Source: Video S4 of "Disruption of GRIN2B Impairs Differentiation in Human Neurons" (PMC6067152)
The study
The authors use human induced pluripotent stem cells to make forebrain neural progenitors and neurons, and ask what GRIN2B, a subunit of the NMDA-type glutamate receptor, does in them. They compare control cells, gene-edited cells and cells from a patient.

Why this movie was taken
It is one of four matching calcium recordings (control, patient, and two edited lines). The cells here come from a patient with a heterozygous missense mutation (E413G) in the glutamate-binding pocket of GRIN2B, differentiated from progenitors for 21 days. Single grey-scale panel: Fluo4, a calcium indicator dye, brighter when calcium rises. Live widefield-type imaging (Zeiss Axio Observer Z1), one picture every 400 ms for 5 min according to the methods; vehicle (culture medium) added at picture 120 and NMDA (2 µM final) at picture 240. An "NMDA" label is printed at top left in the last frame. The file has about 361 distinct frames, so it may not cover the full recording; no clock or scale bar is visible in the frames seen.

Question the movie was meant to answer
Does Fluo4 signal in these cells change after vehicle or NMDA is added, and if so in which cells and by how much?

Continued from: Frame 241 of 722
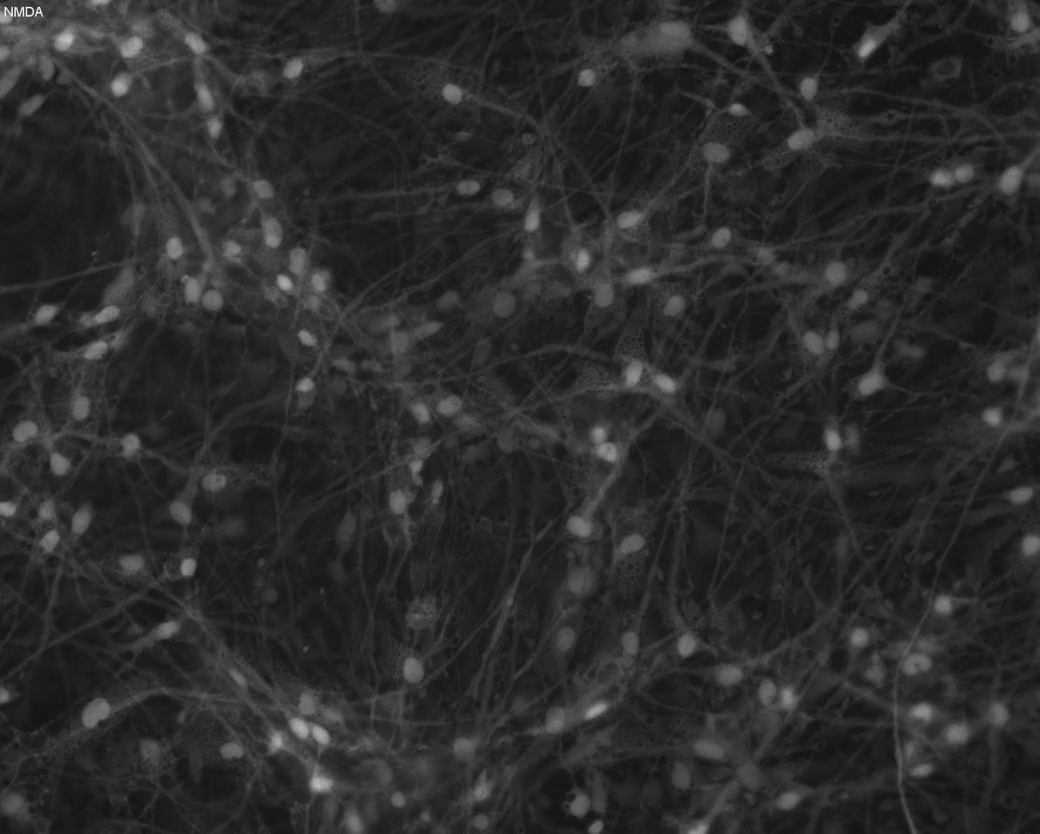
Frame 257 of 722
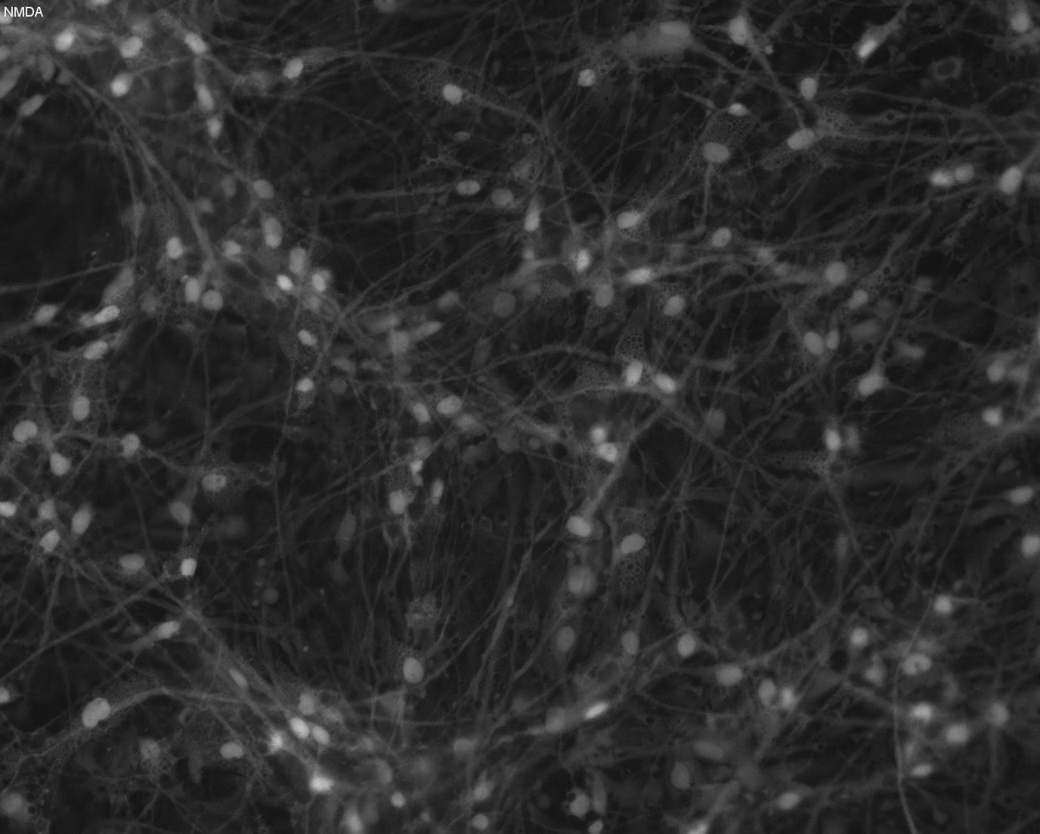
The NMDA response keeps building across the culture. About 6 s after the label, on the inferred timing, a typical soma stands about a third above its pre-NMDA level, and nearly nine in ten have gained more than 10%, in the upper-left, central and lower clusters alike. Somata that were already bright gain too, as do the neurites and bundles between them, so this is recruitment of the population rather than a few cells coming into view. The field shows no real sideways movement, and a focus shift would not produce such a steady, shared climb.

A rise over seconds fits agonist still mixing, continuing entry through NMDA receptors and voltage-gated channels, and excitation passed between neurons, with entry outpacing pumps and exchangers.

Not every cell follows. The broad cell beside the upper-left bundle peaks early and starts to fall, so it behaves as a transient rather than a plateau. The long lower-right neurite loses signal, now along its lower part too, and a small minority of somata stay flat or dim. The response clearly exceeds the earlier spontaneous and vehicle-period activity.

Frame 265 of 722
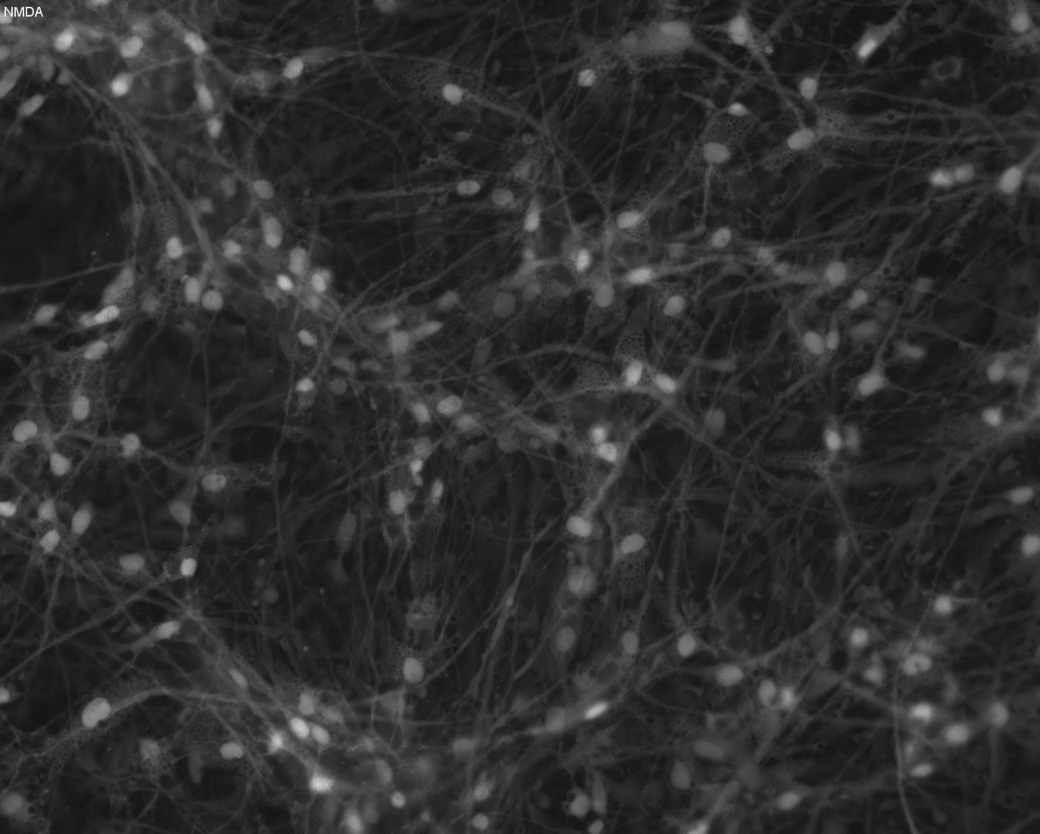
Calcium is still climbing in most cells about 10 s after the NMDA label, on the inferred timing. A typical soma gains a few per cent more over these 3 s and now stands about 40% above its pre-NMDA level; bundles rise with it. The gain is smaller per second than at the start, so pumps and exchangers are beginning to catch up with entry, but balance has not yet been reached. No wave crosses the field: the clusters rise in parallel, as expected when bath agonist reaches all of them.

The broad cell beside the upper-left bundle continues to fall, so its early peak was a separate, shorter event, perhaps store release or a reaction to the addition itself. The long lower-right neurite also declines further.

The patient cells therefore do respond to 2 µM NMDA. E413G lowers glutamate potency strongly in pure mutant receptors, but less in receptors that also contain a normal GluN2B (PMC11127902), so mixed and fully normal receptors could carry this current. Whether it is smaller than normal needs the control recording.

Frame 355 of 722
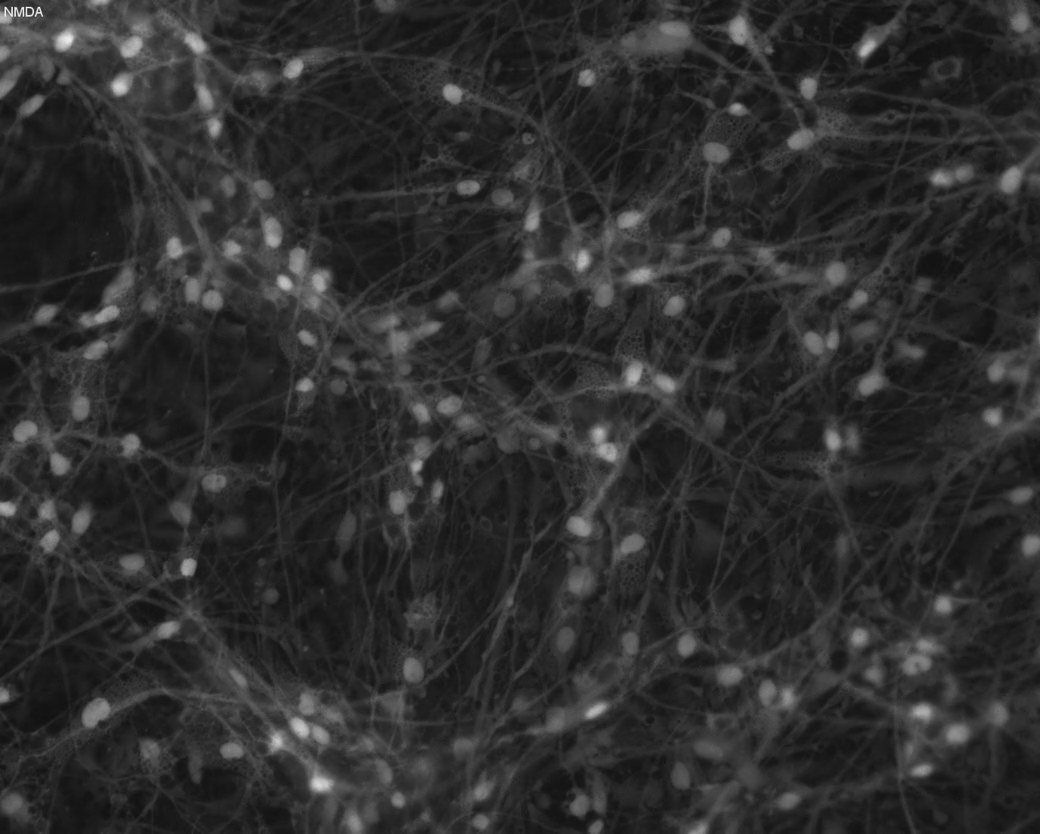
The NMDA response reaches its peak and settles into a plateau. Fluo4 in a typical soma climbs until about 25 s after the label, on the inferred timing, to roughly 50% above its pre-NMDA level; about nine somata in ten have gained more than 10%. By 46 s most hold close to that height. Entry through NMDA receptors and voltage-gated channels is probably now balanced by pumps and exchangers, while receptor desensitisation may also limit further rise.

Individual cells shape this differently. A soma beside the ring-shaped cell in the lower-right cluster keeps climbing through most of the interval and gains well over half again. A few somata at the right edge of the upper-left cluster peak and fall back, and the broad cell beside the bundle drops to a low, steady level that is still above its start. The large bundle passes its peak and dims modestly.

The long lower-right neurite falls further while its surroundings rise, so its calcium follows its own recovery rather than the NMDA response.

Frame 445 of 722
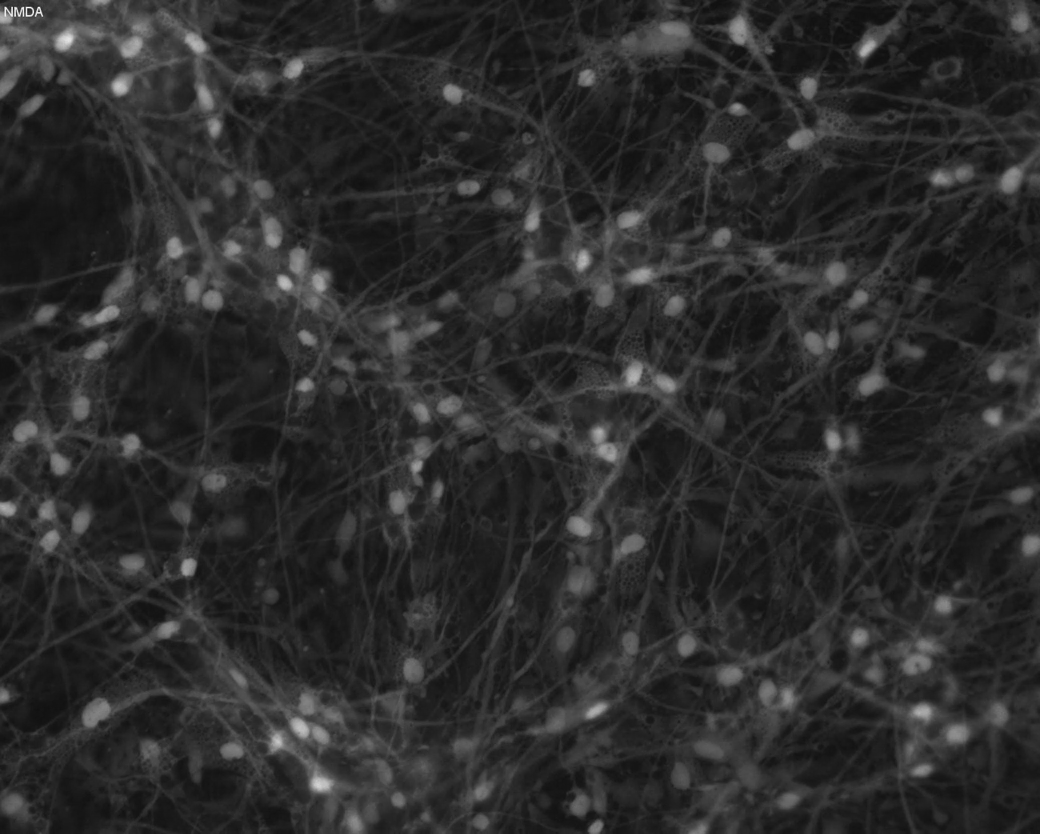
About 82 s after the NMDA label, on the inferred timing, most cells still hold the raised calcium of the NMDA plateau. A typical soma changes by only about 1% over these 36 s and remains nearly 50% above its pre-NMDA level, so entry and removal stay closely matched while the agonist is present. The large upper-left bundle and some of the brightest somata dim gradually, which could be slow clearance, desensitisation or mild bleaching.

One soma at the bottom border makes a separate slow transient: it climbs by about half over some 25 s and then begins to fall. It was already rising and falling before NMDA, so its own cycling continues on top of the plateau. The soma beside the ring-shaped cell passes its peak and starts down.

Otherwise local events are few. Cells already loaded with calcium and depolarised may have less room for spontaneous transients, or a transient may simply be proportionally smaller on the higher background.

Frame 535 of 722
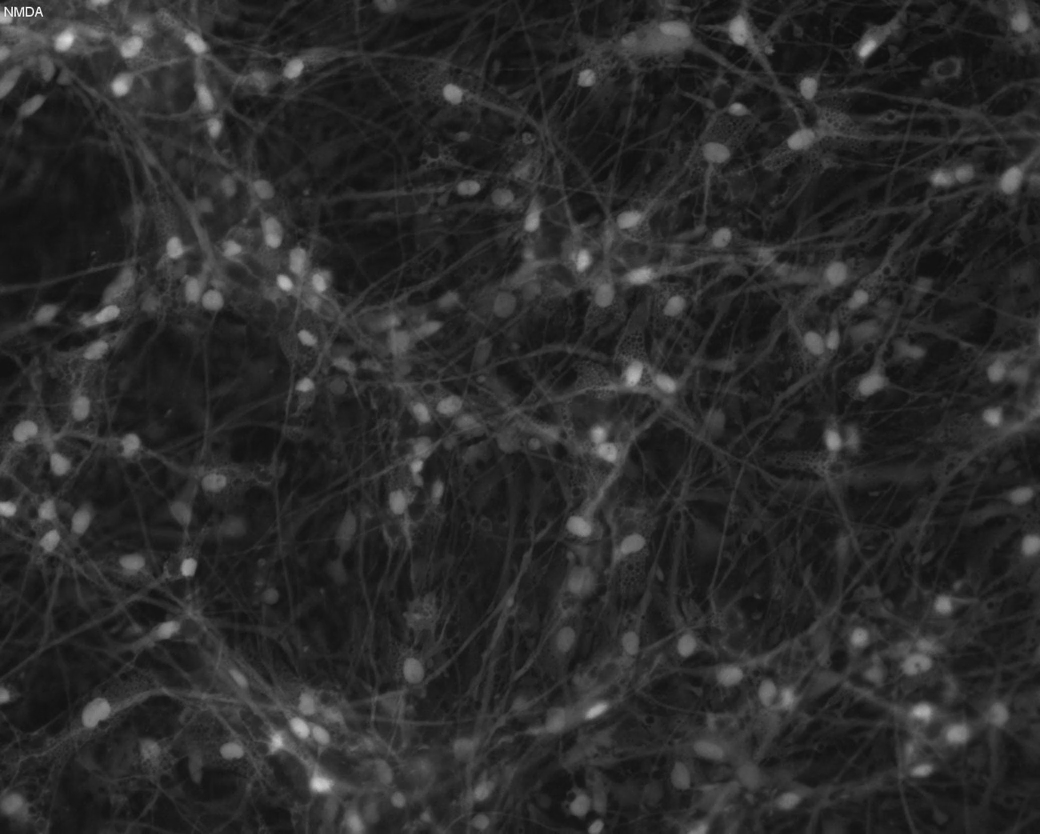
About 118 s after the NMDA label, on the inferred timing, the culture is still on its raised plateau but slowly coming down. A typical soma loses 2–3% over these 36 s and remains about 45% above its pre-NMDA level. The two cells that peaked late, the soma beside the ring-shaped cell and the one at the bottom border, fall more clearly, so their pumps and exchangers now outpace entry.

This slow decline with agonist presumably still present fits desensitising NMDA receptors, inactivating voltage-gated channels or stronger calcium extrusion, with mild bleaching possible. Cells are not at the ceiling of the display, so a further rise would have been visible. Neurites keep their form, without obvious beading or swelling, so there is no visible sign of calcium overload.

No second wave of recruitment appears, so the response is a single sustained rise rather than repeated network bursts.

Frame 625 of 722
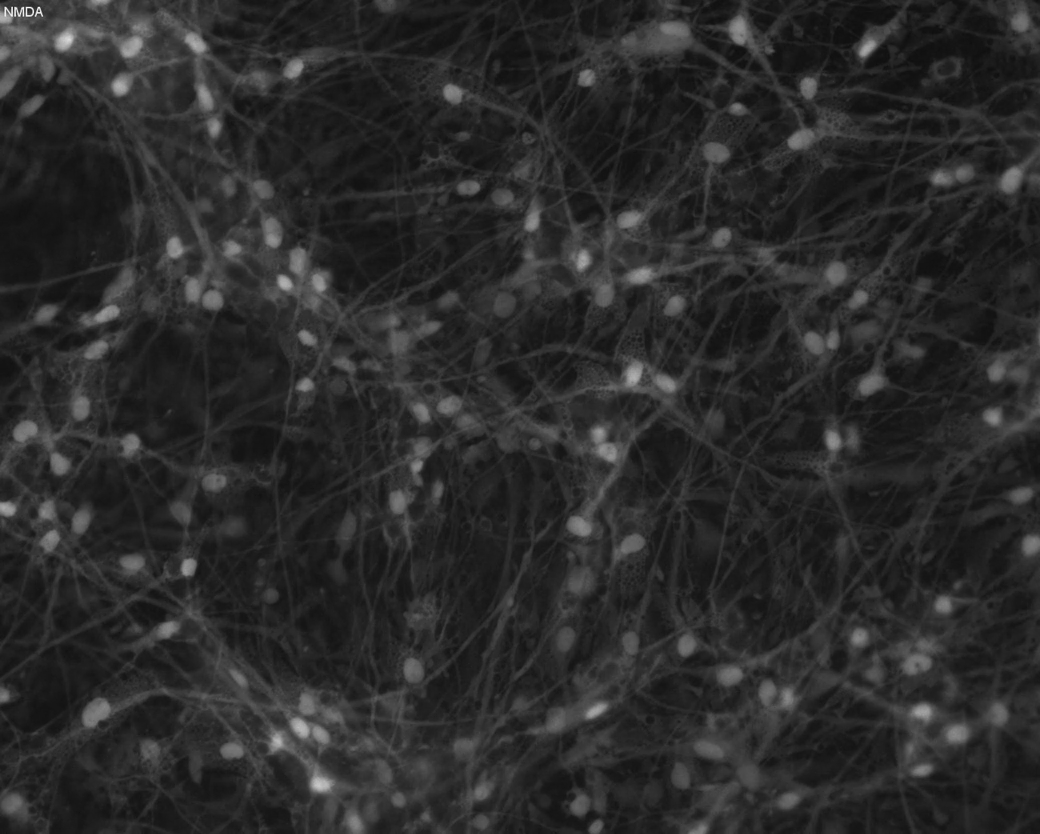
About 154 s after the NMDA label, on the inferred timing, calcium is slowly declining in nearly all cells together. A typical soma loses 4–5% over these 36 s and now stands a little under 40% above its pre-NMDA level. No soma or bundle shows a distinct new rise, and the soma beside the ring-shaped cell continues its recovery.

The uniform pace suggests a shared cause: gradual desensitisation and extrusion across the population, or some bleaching of the dye. The movie cannot separate these. Transients like the 17 s one seen after vehicle would probably have been noticed, so slow, isolated events are rarer than before NMDA, although very short spikes could be missed.

The signal remains well above its pre-NMDA level, so entry is still exceeding what it was before the agonist. Neurites and somata keep their form, so there is still no visible sign of delayed calcium overload.

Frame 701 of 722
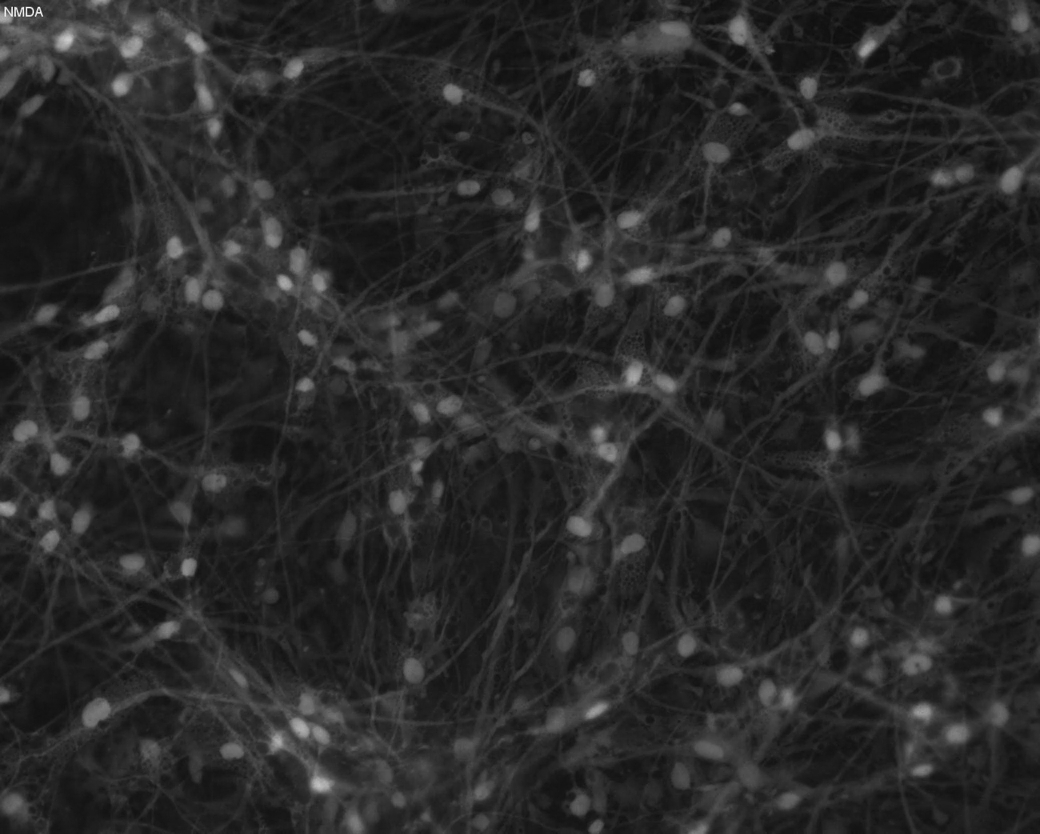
About 184 s after the NMDA label, on the inferred timing, the patient culture is still coming down slowly from its NMDA plateau. A typical soma loses about another 4% over these 30 s and remains about a third above its pre-NMDA level. The decline is shared, with no clear isolated rise, and neurites stay intact.

These cells have shown local spontaneous transients, no broad vehicle response, and a broad, sustained rise at NMDA in about nine somata in ten. So 2 µM NMDA does open enough current in these cells to raise calcium. Receptors with a normal GluN2B or GluN2A probably carry much of it, since one normal allele remains and mixed receptors keep some sensitivity, with voltage-gated channels adding to the rise.

The gain is moderate, roughly half again at its peak. Weak agonist binding by E413G subunits is a plausible reason it is not larger, but fewer receptors, magnesium block or immaturity could also limit it. Judging that requires the matching control and edited lines, measured cell by cell.

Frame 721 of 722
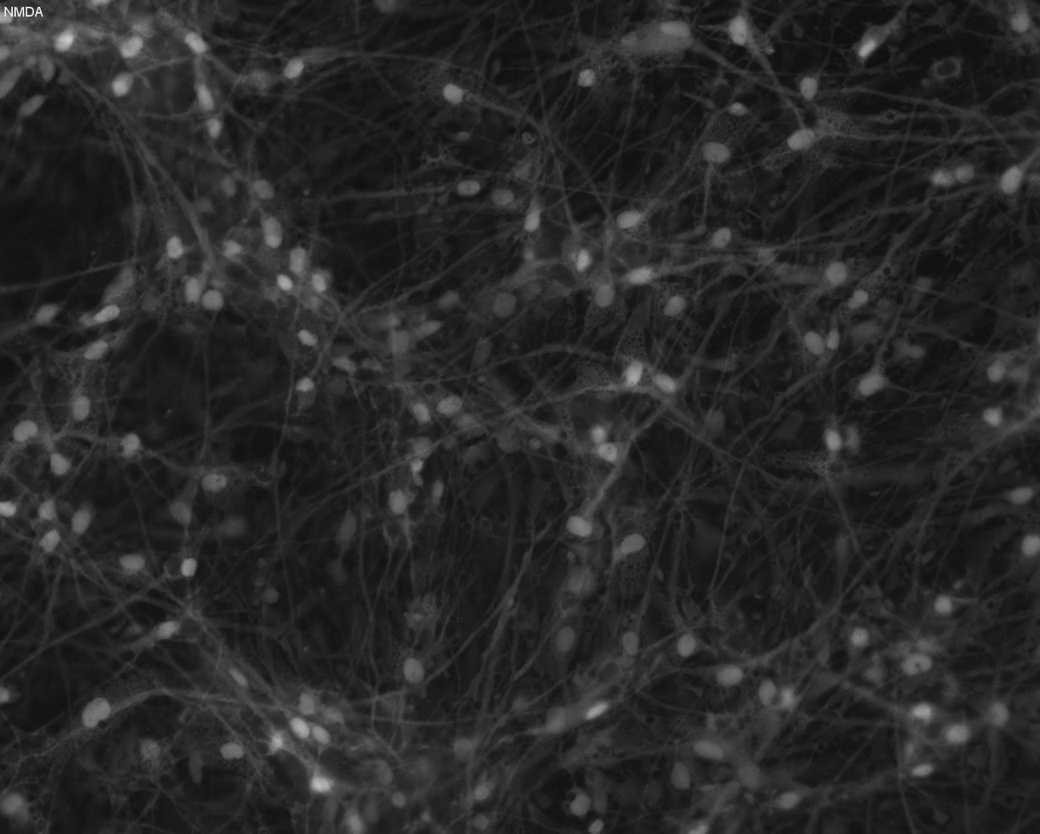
The patient culture ends the recording with calcium still raised, about 192 s after the NMDA label on the inferred timing. Over these last 8 s it drifts down by about 1%, and a typical soma remains about 30% above its pre-NMDA level; four in five are still more than 10% above. Because most cells had faded before NMDA, this is close to where they stood when recording began. The whole movie spans about 288 s, close to the stated 5 min, which supports the inferred timing.

The response was broad in cells but moderate in size. In the matching control recording, measured the same way, somata rise about 2.6-fold at NMDA, compared with about 1.6-fold here. The dose is therefore enough to drive a larger response in control cells. Weaker agonist binding by E413G subunits would fit this difference, as would fewer receptors or less mature neurons; one recording per line, with unknown dye loading and display scaling, cannot choose between them.

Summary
This patient culture mixes young neurons, linked by bundled neurites, with broad vacuolated cells of unknown identity. Fluo4 reports the balance between calcium entry or store release and removal by pumps and exchangers. If each file frame represents 0.4 s, vehicle arrived at about 48 s, NMDA at about 96 s, and the movie ended near 288 s. Before vehicle, individual somata, a vacuolated process and neurites gained or lost calcium independently, while most somata drifted down. Vehicle lifted the background light everywhere but not the signal in most somata; a few cells switched on at different times and later recovered. At NMDA, nearly all clusters brightened together from the first picture, kept rising for about 25 s, held a plateau, and declined slowly while staying raised to the end. The long lower-right neurite went the other way and faded.

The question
The movie answers this. Vehicle produced no broad change in cells (frames 121–239): soma signal above local background changed by about −2%, and only about one soma in ten gained more than 10%. NMDA raised Fluo4 in most somata, with neurites and bundles: about 20% at once (241), about a third by 6 s (257) and about 50% at the peak (near 301–309), when nine in ten somata had gained more than 10%. A few stayed flat or dimmed. At the end a typical soma was still about 30% above its pre-NMDA level. Because cells had faded before NMDA, the peak is only about 15% above the start of the recording. The field did not jolt, and vehicle did not do this, so focus shift or addition alone does not explain it. Measured the same way, with one recording per line, control somata rose about 2.6-fold and patient somata about 1.6-fold. The heterozygous edited line rose about 1.9-fold, and the line with both alleles edited showed no early rise. A response that is present but smaller fits one normal allele with weakly binding E413G subunits: glutamate EC50 is about 0.9 µM for normal, 21 µM for mixed and 82 µM for pure mutant receptors (PMC11127902). Receptor number, maturity, dye loading and display scaling remain alternatives.

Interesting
First, one neurite lit up from its upper part to its lower part over about 5–6 s (frames 15–33), stayed bright for over a minute, then faded, upper part first (from about 195) and lower part from NMDA onward. This is far slower than an action potential and could be a calcium wave or local injury. I am confident of the event, not the cause. Tetrodotoxin, calcium-channel blockers, store blockers and a viability dye would help.

Second, one broad cell beside the upper-left bundle was bright at the start, rose again about 2–4 s after vehicle (125–131, lasting about 17 s), and peaked early at NMDA (241–249) before falling back while neurons held their plateau. It may be a progenitor or glia-like cell reacting to flow or released ATP. Confidence is high for the events and low for identity and cause. Staining for SOX2, GFAP and MAP2, repeated vehicle additions and purinergic blockers would test this.

Third, slow local transients were common before NMDA but almost absent on the late plateau (about 355–721); a soma at the bottom border was the clear exception. Sustained depolarisation may suppress them, or a higher background may hide them. Confidence is moderate for the count and low for the cause. A longer vehicle-only recording and NMDA with the antagonist AP5 would separate these.

